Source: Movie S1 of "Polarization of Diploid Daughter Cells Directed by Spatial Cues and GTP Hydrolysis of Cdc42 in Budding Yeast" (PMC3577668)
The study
The authors combine live-cell imaging and mathematical modelling to ask how daughter cells of diploid (a/α) Saccharomyces cerevisiae choose where to polarize and bud. They compare wild type with mutants lacking a Cdc42 GTPase activating protein and/or a bud-site marker.

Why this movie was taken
It is the wild-type reference (a/α diploid, no deletion). The same field is shown twice, in greyscale. Left: Gic2-PBD-RFP (tdTomato fused to a domain that binds Cdc42-GTP), a reporter of where active Cdc42 is. Right: Cdc3-GFP, a septin, used to mark the time and site of cytokinesis. Spinning disk confocal, 100× objective, 23–24 °C; each frame is a maximum projection of Z-sections 0.4–0.5 µm apart. Images were taken every 2 min; 24 frames would cover about 46 min if each time point is one frame. No clock or scale bar is visible in the first and last frames.

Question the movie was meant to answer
Where on the cell surface is active Cdc42 over time, and how does its position relate to the septin signal and to cell division?

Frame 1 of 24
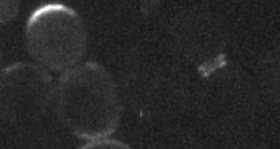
A diploid budding yeast mother and her large bud are at about the time of division, and the daughter's Cdc42 is already strongly polarized. Cdc42 is the small GTPase that directs actin cables and secretion, and so growth, to one patch of cortex. Exchange factors load it with GTP, positive feedback concentrates it, and GTPase-activating proteins switch it off. From other work, a/α cells bud in a bipolar pattern: landmark proteins such as Bud8 and Bud9 mark the poles, acting through the Rsr1 GTPase, and new daughters usually bud opposite their birth site. The GAP Rga1 keeps Cdc42 inactive at the old division site.

Here Gic2-PBD forms a bright, broad crescent at the daughter's distal pole, while the mother carries only weak cortical signal, mainly near her ends. Cdc3 lies at the mother-daughter neck as two parallel bands, the split septin ring that normally accompanies cytokinesis, and no comparable Gic2-PBD enrichment is seen there. The distal cap could be left over from bud growth or be newly assembled; one frame cannot tell. The movie will test whether active Cdc42 stays at this pole, disperses or moves toward the neck as division finishes, and where it settles for the next bud.

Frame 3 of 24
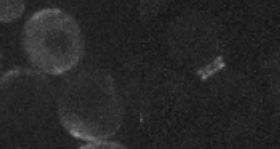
The daughter dismantles her distal Cdc42 cap, so that cap was transient and not yet a settled bud site. Her Gic2-PBD crescent loses about a third of its summed signal in the first 2 minutes, then collapses to a faint rim by the current frame. Her cytoplasm brightens around a dark interior, probably the vacuole, as expected if the reporter falls off the cortex when Cdc42-GTP is lost, probably because GAP-driven hydrolysis now outpaces exchange.

Gic2-PBD also appears along the daughter's side of the septin double ring, brightest as a small focus beside one end of it and there about as bright as what is left of the distal cap. It could be a new cluster seeded at the division site, but one frame cannot show that it will persist, and nothing visibly travelled there from the distal pole. The mother, meanwhile, loses her weak neck-side signal and builds a patch near the pole opposite the neck, so Cdc42 activity is rearranging differently in the two cells, although this alone does not show that they have divided. Cdc3 stays as two bands, so the septins have not yet disassembled while polarity reorganizes.

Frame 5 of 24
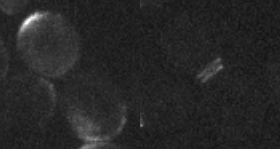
The daughter briefly reverses her Cdc42 axis and then rebuilds her cap at the distal pole, so the earlier collapse did not mean she had abandoned that site. First the last distal rim fades to the level of her sides, and her only enrichment is a weak band along her side of the septin ring, about one and a half times her other cortex. Active Cdc42 is therefore not excluded from the division site at this moment. Within the next 2 minutes or so a bright distal crescent appears, centred almost exactly opposite the ring, while the proximal band nearly vanishes and the cytoplasm dims, as expected if the reporter moves onto newly made Cdc42-GTP.

This switch suggests competition: clusters sharing a limited pool of exchange factor and scaffold tend to resolve to one, and a distal landmark such as Bud8, acting through Rsr1, probably favours this pole. Delayed negative feedback could also make the clusters alternate. No cluster is seen crossing the cell, though 2-minute sampling could miss it.

Cdc3 persists as two bands, somewhat dimmer, so the switch precedes septin disassembly. The mother's patch is brightest midway, then becomes more diffuse with added signal on one flank, so her polarity also remains unsettled.

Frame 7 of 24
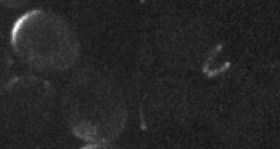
The daughter now separates from her mother while keeping a single distal Cdc42 cap. Cdc3's two bands are still nearly parallel about 2 minutes after the previous frame, then swing into a V by the current one, apart on one side and close together on the other. This shows that each cell carries its own septin ring, so cytokinesis is already complete. The abrupt hinging probably reflects chitinase and glucanases from the daughter weakening the septum until turgor bends the walls apart.

Gic2-PBD strengthens and lengthens at the distal pole, then holds, while the daughter's cytoplasm stays dim and no proximal cluster returns. The cap's small shift matches the tilt of her septin ring, so she probably rotated as a whole rather than moving Cdc42 along her cortex. The distal cluster therefore appears dominant for now, as expected with landmark support and positive feedback.

The mother loses her flank signal mainly in the last step, leaving a diffuse patch near the pole opposite the neck, so competition may be resolving there too.

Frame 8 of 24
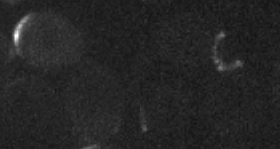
The daughter keeps active Cdc42 at her distal pole while hinging further away from her mother. Cdc3's two arms open to roughly twice their earlier angle but still meet at one side, as expected if septum digestion has freed one edge of the junction while the other still holds. The daughter's septin arm turns by about 20° and her Gic2-PBD cap by about 15° in the same sense, which supports whole-cell rotation rather than Cdc42 travelling along the cortex.

Within the cap, Gic2-PBD becomes less even, with a bright core almost directly opposite the septin arm and a dimmer arc beyond it. The core is no brighter than before while the summed cap signal falls by about a third, so she seems to lose Cdc42-GTP from the flank, for example by GAP-driven hydrolysis, rather than concentrate it into the core; one interval cannot separate this from fluctuation. No Gic2-PBD enrichment appears beside her septin ring, consistent with Cdc42 being kept inactive there, for example by Rga1.

The mother's patch opposite the neck nearly disappears. Signal in neighbouring cells also fades, so a focus change may exaggerate this loss.

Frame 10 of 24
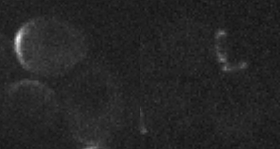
The daughter's distal Cdc42 cap fluctuates but does not relocate. Gic2-PBD loses its bright core and weakens along the crescent, then recovers within about 2 minutes as a broad cap centred on the pole opposite her septin ring. This fits rapid GTP loading and hydrolysis at a site still held by feedback and probably a landmark. A neighbouring cell's polar signal dips at the same moment, so focus may exaggerate the drop. The narrowing suggested in the last note did not persist, so the cluster has not yet condensed into a bud-site patch.

Separation slows: the two Cdc3 arms stay at roughly a right angle, and a small gap opens where they met. The daughter's ring looks patchier, perhaps because its old septins are starting to disassemble. Active Cdc42 remains undetectable beside it, so the division site stays excluded as the old ring ages.

The mother shows no clear cap of her own; the bright signal beyond her far end could belong to her or to an adjoining cell.

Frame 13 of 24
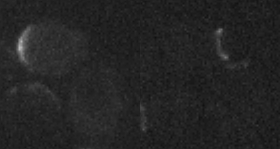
The daughter keeps active Cdc42 at her distal pole for these roughly 6 minutes, so the site is stable even though the amount of Cdc42-GTP there is not. Gic2-PBD stays bright at first while the crescent's flanks shorten, then its peak dims in the last step without moving off the pole. Trimming by GAPs around a landmark-supported core could explain this, but the dimming is within her earlier fluctuations. Her proximal cortex, beside the old septin ring, still shows no enrichment.

The two septin rings now age differently. The gap between them widens, and the mother's Cdc3 becomes faint and broken while the daughter's remains a continuous arc with bright ends. The mother may be disassembling her old ring sooner, although tilt could contribute; a neighbouring cell's ring does not fade, arguing against general bleaching. The daughter's earlier patchiness therefore did not mark the start of rapid disassembly.

The mother still builds no clear cap; the signal beyond her far end flickers and then vanishes.

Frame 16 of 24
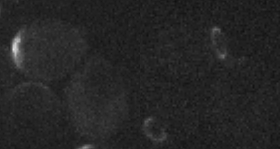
The daughter boosts active Cdc42 at her distal pole and then trims it to a shorter cap, still without changing poles. Gic2-PBD more than doubles in total within about 2 minutes and extends along one flank, so the dimming in the last note was a fluctuation. In the last step the flanks retreat, leaving a compact cap. Its peak does not rise as it shortens and the total falls by more than a third, so she is losing Cdc42-GTP at the edges, perhaps to GAPs, rather than visibly drawing it toward one point. A bud site could still form here, but an earlier narrowing reversed, so this one needs to persist.

The daughter's Cdc3 opens into a thin, nearly closed loop while its total stays steady, showing that the earlier arc was a largely intact ring seen nearly edge-on. A neighbour's ring opens over the same frames, so the cells may be tilting together. No Gic2-PBD enrichment appears within or beside this old division site, consistent with continued exclusion by Rga1.

The mother's Cdc3 shrinks to faint specks, supporting earlier septin disassembly on her side. Her Gic2-PBD remains diffuse; the bright cap beyond her far end curves toward her, so it probably belongs to a neighbour.

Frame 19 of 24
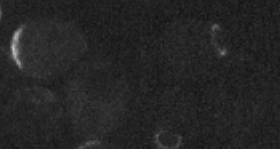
The daughter keeps her Cdc42 domain anchored at the distal pole, but its width is still unsettled. Gic2-PBD first holds as a compact, bright cap, then within about 2 minutes thins into a long, dimmer arc reaching far along one flank, and by the current frame retracts to a shorter, patchy cap on the same pole. As the arc lengthens its peak falls by about two fifths and its summed signal by about a fifth, so spreading of a limited pool over more cortex can be only part of the change. Neighbouring caps brighten in that same frame, so a focus shift may also contribute. The compact cap in the last note was therefore not a final commitment. No new Cdc3 gathers beneath it, so a bud-site septin ring has not visibly begun.

The daughter's old ring turns from a loop to two bright ends joined by a faint side, but its total Cdc3 changes little in this interval, so tilt or focus explains the new shape better than disassembly. The mother's last Cdc3 specks sink into the background. Her ring is therefore gone while the daughter's is still largely present, and no Gic2-PBD enrichment forms at the daughter's old site. The mother remains unpolarized.

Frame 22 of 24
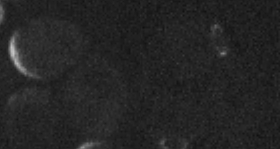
The daughter keeps active Cdc42 on her distal side, but the domain shifts its balance along the cortex. Gic2-PBD first brightens and widens, with two peaks in one cap, then evens out into a longer, dimmer arc. By the current frame one flank has retreated while the opposite flank reaches further round the cell. The old septin ring barely turns, so this probably reflects uneven Cdc42 activation and hydrolysis at the cap's edges rather than whole-cell rotation. The initial gain in both width and total signal argues further against a fixed pool being spread thinner, although a neighbour's cap brightened simultaneously, so focus may contribute.

The daughter's Cdc3 remains as two unequal ends joined by faint sides, with nearly the same total as before, so any disassembly is slow. Active Cdc42 still avoids this division site, and no new septins collect under the cap. Her Cdc42 is therefore held at one pole, but no compact bud site is visible. The mother remains unpolarized.

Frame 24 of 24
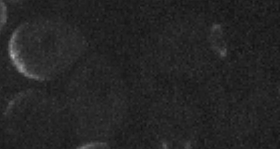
The daughter ends the movie with active Cdc42 still confined to her distal side, but its peak wanders within that domain. Gic2-PBD first concentrates on one flank, then within about 2 minutes this peak fades by about half, and a dimmer, patchy arc is left reaching along the opposite flank, which brightens only slightly. Her old septin ring hardly turns, so local gain and loss of Cdc42-GTP explains this better than rotation. Competing patches within a landmark-supported zone are a likely cause, though a flank-to-flank slide could be missed at this sampling.

The daughter's Cdc3 again forms a thin, closed loop, so her ring is still intact; its total is only about a fifth lower than some 20 minutes earlier, consistent with slow disassembly. Active Cdc42 remains absent there. After the brief proximal signal early on, she has held the pole opposite her division site, consistent with landmark guidance and Rga1 exclusion, but this wild-type cell alone cannot test either. No new septin ring or bud appears, so the final bud site remains unseen.

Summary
Cdc42-GTP marks where yeast will grow. Feedback concentrates it, GAPs switch it off, and landmarks acting through Rsr1 bias its position. Times assume 2 minutes per frame. At 0 min the septin ring was already split and the daughter carried a strong distal Gic2-PBD cap. By 4 min that cap had collapsed and a weak signal appeared on her side of the septin ring; at 6 min this was her only enrichment. By 8 min the distal cap was back and the proximal signal nearly gone. By 12 min the two septin rings had hinged apart, so cytokinesis was complete and septum digestion probably under way. The daughter then swung around the junction until about 18 min, her cap turning with her septin ring and staying opposite it. From then to 46 min active Cdc42 stayed on her distal side, while its brightness, width and peak kept changing. The mother's early patches faded without a lasting cap, and her old ring had disappeared by about 34–36 min; the daughter's persisted with only modest loss. No new bud or septin ring formed.

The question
This movie answers partly. In the daughter, active Cdc42 lies mostly at the pole opposite the septin-marked division site. It is distal before visible separation (frame 1), lost there with a weak band beside the septins (frames 3–4), distal again by frame 5, and distal through separation and afterwards (frames 7–24). Gic2-PBD never builds a lasting cluster at the old ring, so exclusion from the division site is not absolute during the septin double-ring stage but holds afterwards. The split ring in frame 1 means the approach to cytokinesis was missed, and its exact moment is only bracketed before frame 7. The final bud site is unseen, and one wild-type cell cannot show whether Rga1 or a landmark causes this pattern. The companion movies are informative: one *rga1* daughter (Movie S2) and the *rga1 bud8* daughter (S4) also lose the distal cap at the double-ring stage but then keep active Cdc42 at the division site; another *rga1* daughter (S3) stays distal, and the *bud8* daughter (S5) gathers weak signal on the proximal side. Both a GAP and a distal landmark thus probably help, with single cells as evidence.

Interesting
1. Active Cdc42 left the distal pole, appeared at the division site and returned (frames 3–5). The poles may compete around division before a landmark and Rga1 decide. Confidence is moderate: it happened once here, but S2 and S4 show the same distal-to-proximal switch without the return. Faster volumetric imaging of many daughters, including *bud8*, *rga1* and *rsr1* mutants, would test it.

2. The mother lost her old septin ring by about frame 18, while the daughter kept hers to the end. Septin disassembly may be timed separately in each cell, perhaps through G1 length, which is longer in daughters partly through Ace2 and Ash1 (PMC2756959). Confidence is low to moderate: in S3 the mother's ring also fades first, but in S5 the daughter's is the dimmer one, and tilt and focus alter ring appearance. Total Cdc3-GFP per ring could be measured in many pairs alongside a G1 marker such as Whi5, with and without Ace2.

3. The daughter's Cdc42 peak shifted from flank to flank within the distal zone (frames 14–24), and shorter caps formed by losing signal at their edges, not by becoming brighter. She may choose a pole first and a precise bud site later. In haploid daughters active Cdc42 also wanders in early G1 before its axis stabilizes (PMC7328677). Confidence is low to moderate, given focus changes and 2-minute sampling. Following cells until a new septin ring forms, with Cdc24 or Bem1 labelled, would show when wandering stops.

